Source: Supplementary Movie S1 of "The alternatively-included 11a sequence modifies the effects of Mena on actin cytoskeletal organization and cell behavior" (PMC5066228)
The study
Mena is an Ena/VASP-family regulator of actin filament assembly. Mena11a is an alternatively spliced form carrying 21 extra amino acids. The authors compare the two forms in cultured cells, asking how each relates to actin organization, cell edge behaviour and motility.

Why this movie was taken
It is part of the growth factor experiments in MTLn3 mammary carcinoma cells. Three panels, labelled in the frames, show cells stably expressing, left to right, GFP alone (control), GFP-Mena and GFP-Mena11a. Cells in this assay were serum-starved for 4 h, then given a bath application of 5 nM EGF, 60 s into the recording (clock 01:00); EGF is present for the remaining 300 s. Imaging is time-lapse differential interference contrast (greyscale, transmitted light); no fluorescence is shown, so the GFP-tagged proteins themselves are not visible. One frame every 3 s for 360 s; the printed clock (min:s) runs from 00:00 to 06:00. No scale bar is given.

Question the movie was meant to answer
How do the cell edges behave before and after EGF is added, and does this differ among cells expressing GFP, Mena or Mena11a?

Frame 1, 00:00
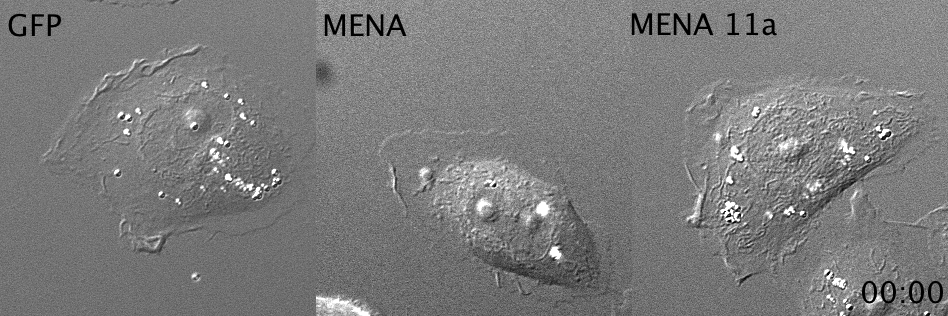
These are MTLn3 mammary carcinoma cells, which move by pushing out thin, actin-filled lamellipodia. At such an edge, Arp2/3 builds a branched network, and Ena/VASP proteins such as Mena hold on to growing barbed ends, adding actin and delaying capping. In earlier work on these cells, EGF binding its receptor triggered cofilin release and Arp2/3 activation within a minute or so, producing a broad wave of protrusion over the next few minutes. The experiment asks whether extra Mena, or Mena carrying the 11a insert, changes that response.

After 4 h without serum and with EGF still a minute away, the cells should be near their basal signalling state, yet their edges are not bare. The GFP cell is well spread, with a long folded ridge along one margin and a smaller fold on the opposite side, probably ruffles where membrane has lifted off the substrate. The Mena cell has a thick, compact body and a very thin lamella reaching out from one end, bounded by a faint rim. The Mena11a cell is broad, with upright folds along one side and a neighbour close by. DIC shows thickness gradients rather than actin, and one frame cannot show whether any edge is advancing. With one main cell per panel, these starting shapes may simply be cell-to-cell variation.

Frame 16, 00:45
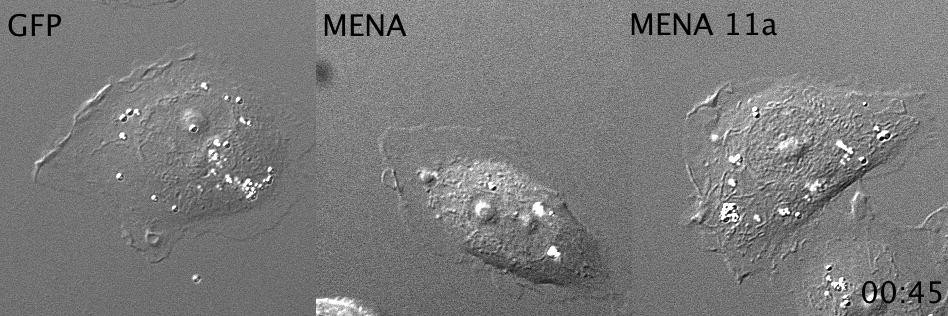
Even before EGF arrives, all three cells are remodelling their edges, so serum starvation has lowered protrusive signalling without stopping actin turnover. The GFP cell is the most active: the pointed end of its ridged margin creeps outward in small steps, and the ridge tightens from a wavy double fold into a narrow rim at that end while its upper stretch slides slightly inward. Its opposite fold meanwhile relaxes into a low, rounded lobe. This pattern fits slow local assembly at one site while a ruffle settles elsewhere, probably driven by leftover Rac and Arp2/3 activity.

The Mena cell is already protruding at one edge: the upper rim of its lamella creeps steadily outward, while the side around its corner fold draws in slightly and a small loop rises there by 00:45. The thin margin beneath the body withdraws and its fine projections fade. In the Mena11a cell, the tall side fold subsides as another thickens at the upper corner, with little net spreading.

The baseline is therefore local and unsynchronised, with one slowly advancing rim among ruffles, and any EGF response must be judged against that. Differences between these single cells cannot yet be assigned to the isoforms.

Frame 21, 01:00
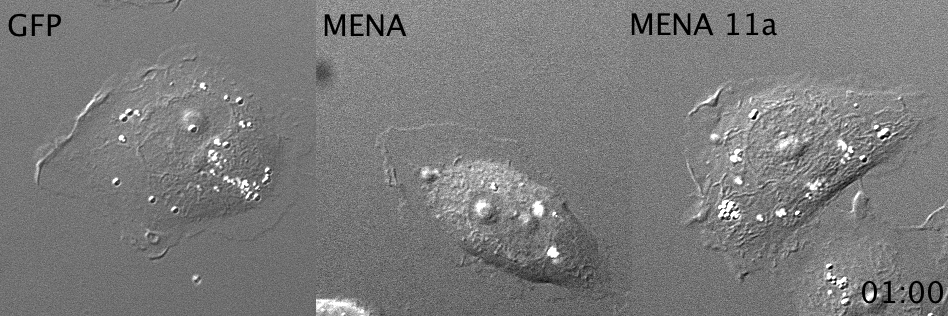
In the last seconds before EGF takes effect, all three cells keep turning over ruffles and only the Mena cell gains ground clearly, so this is the end of the baseline. In the GFP cell, the upper stretch of the ridged margin breaks into shorter folds lying slightly further inside the edge, while the pointed end stops creeping outward and thickens. This is probably a ruffle folding back where the lamellipodium has lost its grip on the substrate: actin still assembles, but the edge does not advance.

In the Mena cell, the small corner loop collapses into a short upright fold within a few seconds, while the upper rim of the lamella continues its slow outward creep. The Mena11a cell keeps its corner and side folds with only slight reshaping. Its refractile granules, probably lysosomes or lipid droplets, shuffle within their clusters, showing ordinary intracellular movement rather than an edge response.

EGF is added at 01:00, so receptor signalling could hardly have altered the actin yet, and the Mena cell's slow advance must be counted as basal.

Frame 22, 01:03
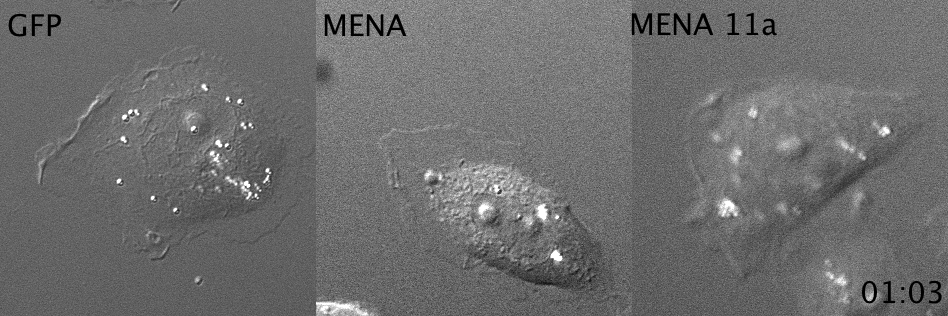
The cells have had EGF for at most three seconds, and none shows an edge response yet. EGF is probably just reaching and activating its receptors. In earlier work on MTLn3 cells, the next steps (PLCγ cutting PIP2, cofilin release and new barbed ends for Arp2/3 and Ena/VASP proteins to work on) took tens of seconds to build into protrusion.

The GFP cell keeps its ridged margin and lower lobe, and the Mena cell keeps the outline of its thin lamella. Their bodies and granules shift slightly together, as expected from a jolt during the addition rather than migration.

The Mena11a cell's folds and granules blur all at once because focus was lost, so this is not ruffle collapse. Likewise, the thin margin that looks sharper beside the GFP cell's granule cluster probably reflects a small focus change, not new lamella. The 01:00 edges remain the baseline, and the Mena11a edge cannot be judged until focus returns.

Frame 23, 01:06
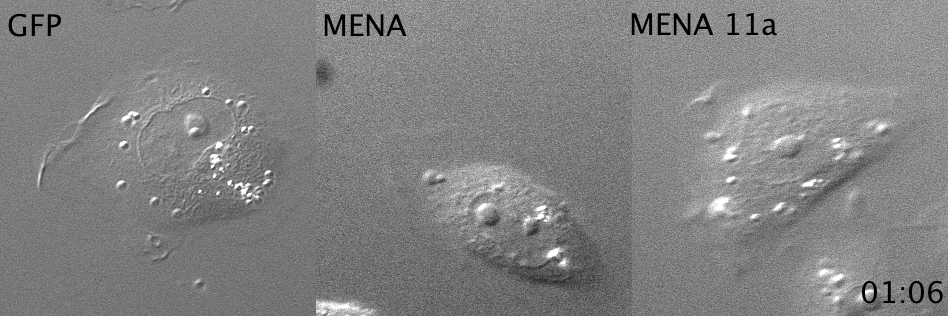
Six seconds into EGF, none of the cells shows a protrusive response that can be trusted. Receptor signalling is probably under way, but the actin has had too little time to build a new edge. The focal plane has shifted in all three panels, apparently upward, since the GFP cell's nuclear boundary and the Mena11a cell's nucleolus come into view while thin margins vanish. The loss of most of the Mena cell's lamella is therefore not retraction; a rim that had been creeping outward would hardly withdraw completely in three seconds.

The shift does reveal height. The GFP cell's long ridge stays crisp while the flat sheet around it disappears, supporting a ruffle standing above the substrate, and the Mena11a cell's corner fold also remains visible. The Mena lamella, by contrast, is probably thin and close to the substrate. The GFP cell's opposite lobe still carries a small raised loop, so that ruffle had not fully settled.

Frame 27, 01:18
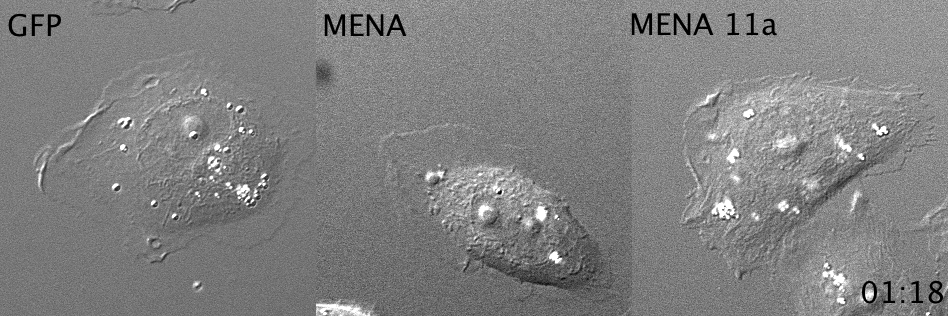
Eighteen seconds into EGF, none of the cells has begun a clear protrusive wave; signalling is probably still upstream of net edge advance. As focus returns, the Mena cell's lamella reappears with much the same outline as before EGF, confirming that it never retracted. Short projections stand beneath its body again, but nearer the lamella end than those seen at 00:00, so they are mostly different structures.

The Mena11a cell gives the firmest reading. From 01:09 it stays sharp, and over nine seconds its side folds and small marginal spikes hold their places while granules only jostle. Faint, roughly parallel lines in its lower, flatter part could be actin bundles or shallow membrane folds; DIC cannot tell which.

The GFP cell's surrounding sheet becomes clear only by 01:18, so its reappearance is not sudden spreading. The lower end of its ridge looks thicker and more curled from 01:15, perhaps renewed ruffling, but the focus was changing too.

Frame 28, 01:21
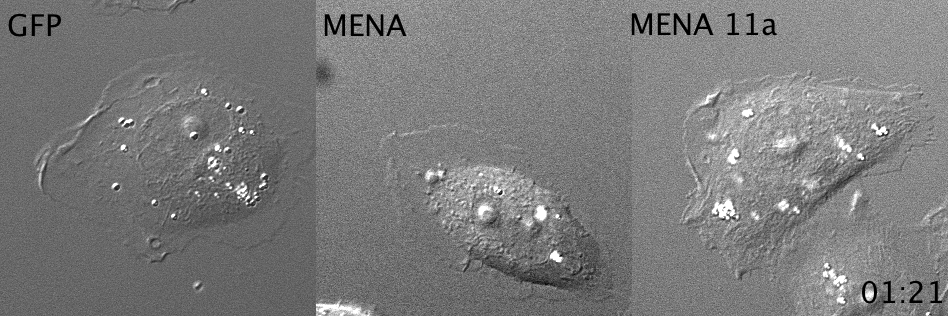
Twenty-one seconds into EGF, none of the cells has started to advance its edge. The GFP cell's thin upper margin keeps its position, and so do the ridge and the small closed fold just inside the margin. The slightly clearer stretch of that margin and the fainter nuclear boundary fit a small remaining focus change rather than new lamella. The ridge's curled lower end persists without extending, so renewed ruffling there remains unproven.

The Mena cell's lamella and the Mena11a cell's side folds and marginal spikes also hold. The clearest movement is inside the GFP cell, where a compact granule cluster opens into a short row, probably ordinary jostling by motors or diffusion.

The delay is expected if receptor signals are still building toward cofilin and Arp2/3 activation. With no cell yet advancing, the movie shows no isoform difference in response onset.

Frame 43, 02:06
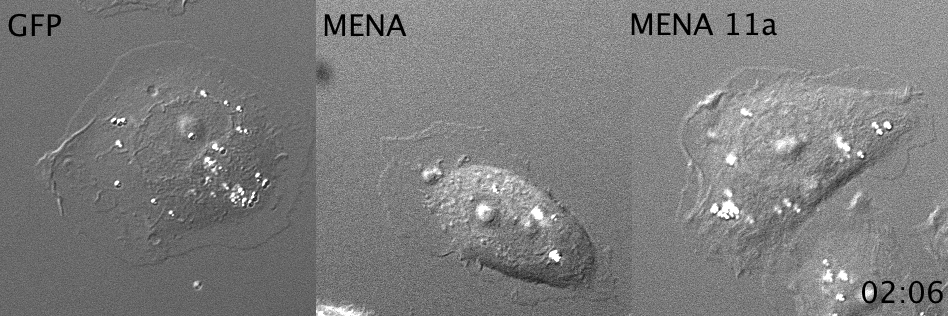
The protrusive wave has begun, and it starts at about the same time in all three cells. Margins leave their baseline positions about 27 to 45 s after EGF (01:27 to 01:45), first at parts of the Mena11a cell's upper edge and last along the GFP cell's upper margin, and by 02:06 broad new sheets have formed. This delay fits receptor signalling that has now freed barbed ends and activated Arp2/3, rather than continued scattered ruffling.

The GFP cell advances its upper and lower margins as smooth arcs; the lower sheet engulfs the former lobe, and the old ridge slides inward and thins as new margin runs outside its upper part. The Mena11a cell pushes a flat sheet beyond its spiky upper edge and another from its right flank, while thin membrane also appears outside its side fold. Slight focus drift cannot explain margins appearing in new positions.

The Mena cell responds in fewer places, but not more slowly: the end of its lamella away from the body advances about as fast as the GFP cell's upper margin, and a thin sheet pushes out again beneath the body. Its upper corner meanwhile draws back a little and small folds rise on the body. With one cell, this localised response is not yet an isoform effect.

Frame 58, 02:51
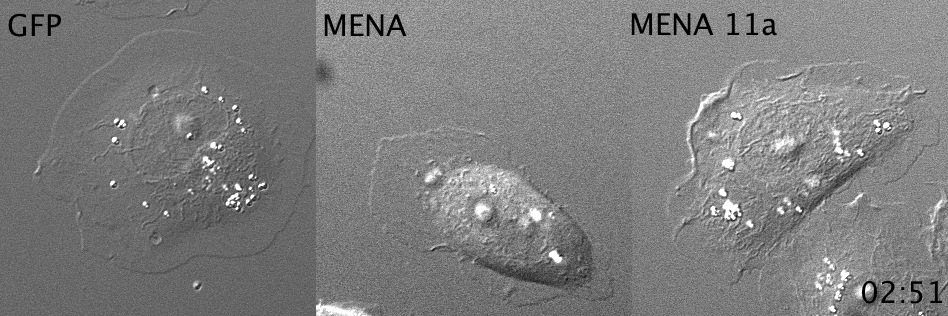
The EGF response continues as lamellipodial spreading, but its form now differs between cells. The GFP cell keeps pushing out its upper and lower margins as smooth arcs, while its old ridge is carried inward and fades into the newly extended sheet, almost gone by 02:51. Probably branched actin assembly is now distributed along the periphery, with enough adhesion to keep the new membrane flat.

The Mena11a cell protrudes and ruffles at different sites. Its lower corner pushes out a thin sheet, at a pace not far below that of the GFP cell's upper margin. From about 02:21, however, its side folds consolidate into a thick, continuous ridge that moves inward, and by 02:51 short folds line its upper edge. Actin is probably still assembling there, but weaker attachment or faster retrograde flow lifts the edge and carries it back. The fine creases over its body sharpen late, partly through focus, so they are not secure evidence of dorsal ruffling.

The Mena cell's lamella gains only at the end away from the body, where it advances and then pauses from about 02:33, while its upper rim sags back slightly. One cell per condition cannot establish that Mena11a favours ruffling.

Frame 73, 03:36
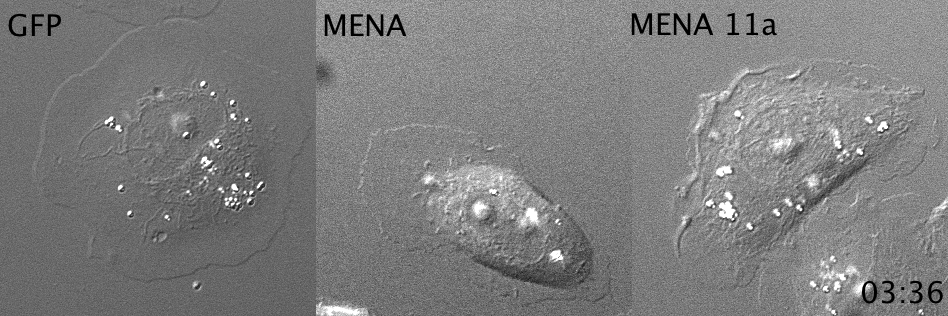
The EGF-driven protrusion continues at nearly full pace 2.5 min after addition, but the GFP cell now also begins to retract. Its upper and lower arcs keep advancing, the upper one reaching a neighbouring cell by 03:36, and the concave margin beside its former ridge fills in. On the granule-rich side, by contrast, the margin starts to withdraw at about 02:50 and keeps moving inward, and the nucleus shifts slightly away from that side. The cell is probably becoming polarised, although the EGF was uniform; other MTLn3 cells have also been scored as polarising after bath EGF [PMC3850953]. Creases sharpen where the thick body meets the lamella, perhaps as cortex rearranges.

The Mena cell's lamella advances again at its far end, as fast as the GFP cell's arcs, and its rim turns wavier from about 03:12. Mena overexpression has not stopped or obviously slowed protrusion at this site.

In the Mena11a cell, the thick side ridge continues inward, thins and breaks up, and a curled fold grows at the lower corner. The upper edge gains a folded rim as it inches out. Beyond the old spiky lower boundary, a faint thin sheet spreads, so flat protrusion and ruffling coexist in this cell.

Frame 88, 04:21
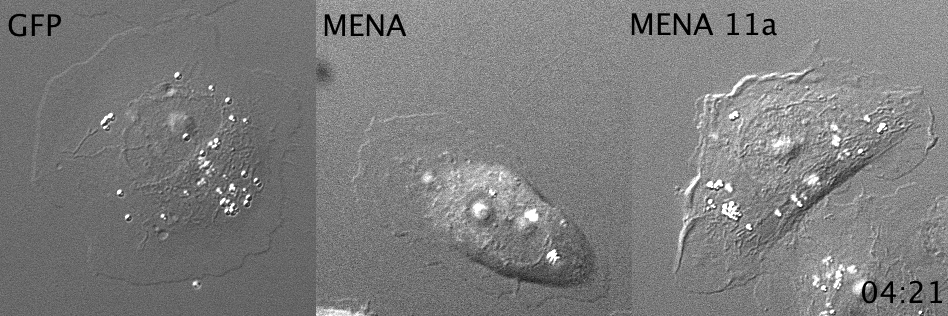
Over three minutes into EGF, the GFP cell is gaining at one side and losing at the other. Its upper arc has met the neighbour's edge, which had also come forward, and the two now abut or overlap; the corner in its outline is where they meet. The free upper margin beside that contact still advances, and the lower sheet creeps out more slowly. The granule-rich side keeps withdrawing, leaving short lines that are probably retraction fibres. The slowing at the top may thus reflect contact as much as any balance between assembly and retrograde flow.

The Mena cell's lamella broadens quickly: its upper corner, stationary until about 03:25, surges outward faster than any GFP margin now moves, and its upper rim begins to advance again behind it. The rim stays thin and wavy, with no large folds.

The Mena11a cell remains the strongest ruffler. Its broken side ridge rejoins into a continuous fold that lies further inward, the lower corner fold lengthens and thickens, and the upper rim becomes a taller ridge with a thin veil, drawn to a point, beyond it. By 04:00 a new curled fold also rises on the right flank. Actin assembly is probably still active there, lifting the margin where adhesion is weak. The sudden body creases near 04:00 are mainly a focus change.

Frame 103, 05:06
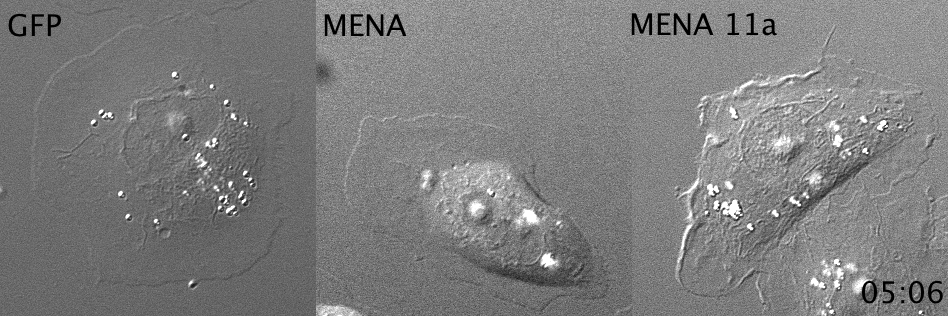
Four minutes into EGF, the cells mostly reshape margin they have already made, though the Mena cell is still protruding. The GFP cell's upper margin pauses beside its contact with the neighbour, and its lower sheet barely moves. Its granule-rich side continues to retract and is fringed by fine lines pointing outward, probably retraction fibres still attached to the substrate. Rear withdrawal is therefore under way while the front pauses.

The Mena cell gains ground along most of its lamella, and its wavy rim becomes smoother and more continuous. The body's upper flank turns concave with a sharper border, perhaps through cortical contraction, although focus may contribute.

In the Mena11a cell, the upper and side ridges lie lower and thinner, while the lower fold curls around the corner and bounds a rounded lobe. A fine spike at the upper margin lengthens: its tip moves outward while the thin veil beside it draws back by 05:06. That makes a growing filopodium or the stiff rib of a collapsing veil more likely than a passive retraction fibre. The right-flank rim stays visible, and from about 04:50 the neighbour's advancing edge meets and overlaps it. Ruffling has thus shifted rather than stopped.

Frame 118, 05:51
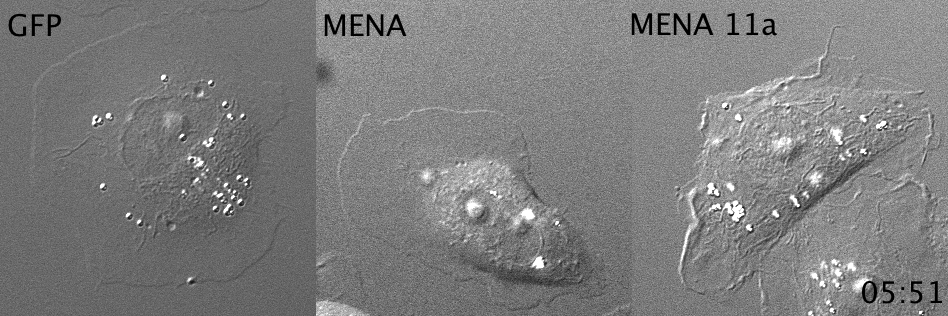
Nearly five minutes into EGF, protrusion continues at selected fronts rather than settling into balance. The GFP cell's free upper margin moves outward again after its pause, and the lower sheet gains slightly. On the granule-rich side the margin has been pulled back almost to the thick body, first baring a row of fine retraction fibres. Front advance and rear withdrawal now give this cell a clear polarity, probably with contraction and loss of adhesion at the rear.

The Mena cell is still gaining ground slowly. Its lamella creeps away from the body, and its rim extends into a continuous arc that joins the body's upper flank, with little ruffling. The body's boundary toward this lamella softens, perhaps through flattening or focus drift.

The Mena11a cell retains its folded upper edge, long spike and rounded lower lobe, whose free margin pushes out further while the fold beside it moves inward. On its right flank a new upright fold rises from about 05:36, with a small thin flap beyond it, close to where the neighbour's edge overlaps. The neighbour's own folded edge also sharpens there. Ruffling thus continues, perhaps encouraged by contact, but these single cells cannot establish an isoform effect.

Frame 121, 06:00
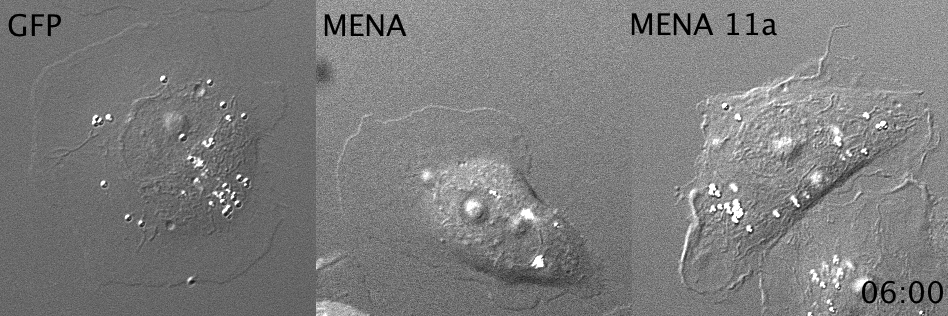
The recording ends with no change of behaviour in these last nine seconds, which are too short for large movements at the pace of the preceding minute. The Mena cell's lamella still edges outward, the GFP cell's broad sheets stay flat, and its granule-rich side remains drawn in close to the body. The Mena11a cell keeps its folded upper edge, long spike and curled lower fold. Its neighbour also holds its edge folds, while a crease across its sheet becomes clearer, perhaps a small dorsal fold or just better focus.

Five minutes after EGF, all three cells have therefore protruded. The GFP and Mena cells mostly kept their new lamellipodia flat, although the GFP cell has also retracted one side, so its response is a polarised shape change rather than pure spreading. The Mena11a cell more often lifted its edge into ruffles and drew its side and upper folds inward while extending its lower lobe. Altered adhesion or actin flow could explain that, but Mena11a already had folds before EGF, so testing an isoform effect needs many cells.

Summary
MTLn3 cells move their edges by polymerising actin beneath the membrane. New filaments push the membrane forward, adhesion keeps the sheet flat, and retrograde flow and tension oppose advance; poorly held edges lift into ruffles. Before EGF (00:00–01:00), all three cells turned over local folds, and the Mena cell's upper rim crept outward. EGF produced no clear response for about 25 s. From about 01:27 to 01:45 thin sheets emerged in all three cells, consistent with the PLCγ, cofilin and Arp2/3 pathway described in MTLn3 cells [PMC3850953]. The GFP cell spread around much of its periphery and lost its old ridge by about 02:51. From about 02:50 its granule-rich side retracted, leaving probable retraction fibres, while its upper margin met a neighbour at about 03:36–03:57, paused, and advanced again where free. The Mena cell protruded from fewer sites, mainly the end of its lamella, but there as fast as the GFP cell and for longer: that edge moved by about a quarter of the body's length and was still advancing at 06:00. The Mena11a cell also protruded, then lifted its side and upper margins into ridges that moved inward, while its lower lobe extended. Actin, adhesion and signalling were not visible.

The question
Partly answered. EGF clearly changed edge behaviour: local folding with little advance (00:00, 01:00) gave way to broad protrusion in the GFP and Mena11a cells by 02:06 and a localised, persistent extension in the Mena cell. Onset did not clearly differ. By 04:21 and 06:00 the GFP and Mena cells had mostly flat, thin sheets, whereas the Mena11a cell carried thick ridges, a curled lower fold and a long spike. That suggests more ruffling with Mena11a, and another Mena11a cell in the companion movie also ends with thick edge folds. But both Mena11a cells had folds before EGF, as did the GFP cell. One main cell per condition here, different starting shapes, contact with neighbours and focus loss around 01:03–01:15 prevent an isoform conclusion. The Mena cell's longer-lasting advance could be a Mena effect or this cell's shape; its speed did not clearly exceed that of GFP.

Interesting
1. The GFP cell's long ridge moved inward and disappeared as flat lamella formed outside it (01:21–02:51). Retrograde flow probably carried it; it may also have supplied membrane for spreading or simply flattened. The movement is secure, the membrane source speculative. Membrane and actin labels with fast volumetric imaging could distinguish these.

2. The GFP cell retracted one side while the others advanced (02:51–06:00), although EGF was uniform, and its nucleus shifted away from the retracting side. Pre-existing asymmetry or rear contractility could set that direction. I am confident of the retraction, not its cause. Myosin II and paxillin imaging, with myosin inhibition, would test it.

3. The Mena11a cell's ridges broke up, rejoined and moved inward (02:51–06:00), while the tip of a spike advanced beside a collapsing veil at its upper margin. Adhesion may be locally unstable, with moderate confidence in the pattern and low confidence in the cause. Paxillin and actin-flow imaging in many cells, on substrates of varied adhesiveness, could test this.

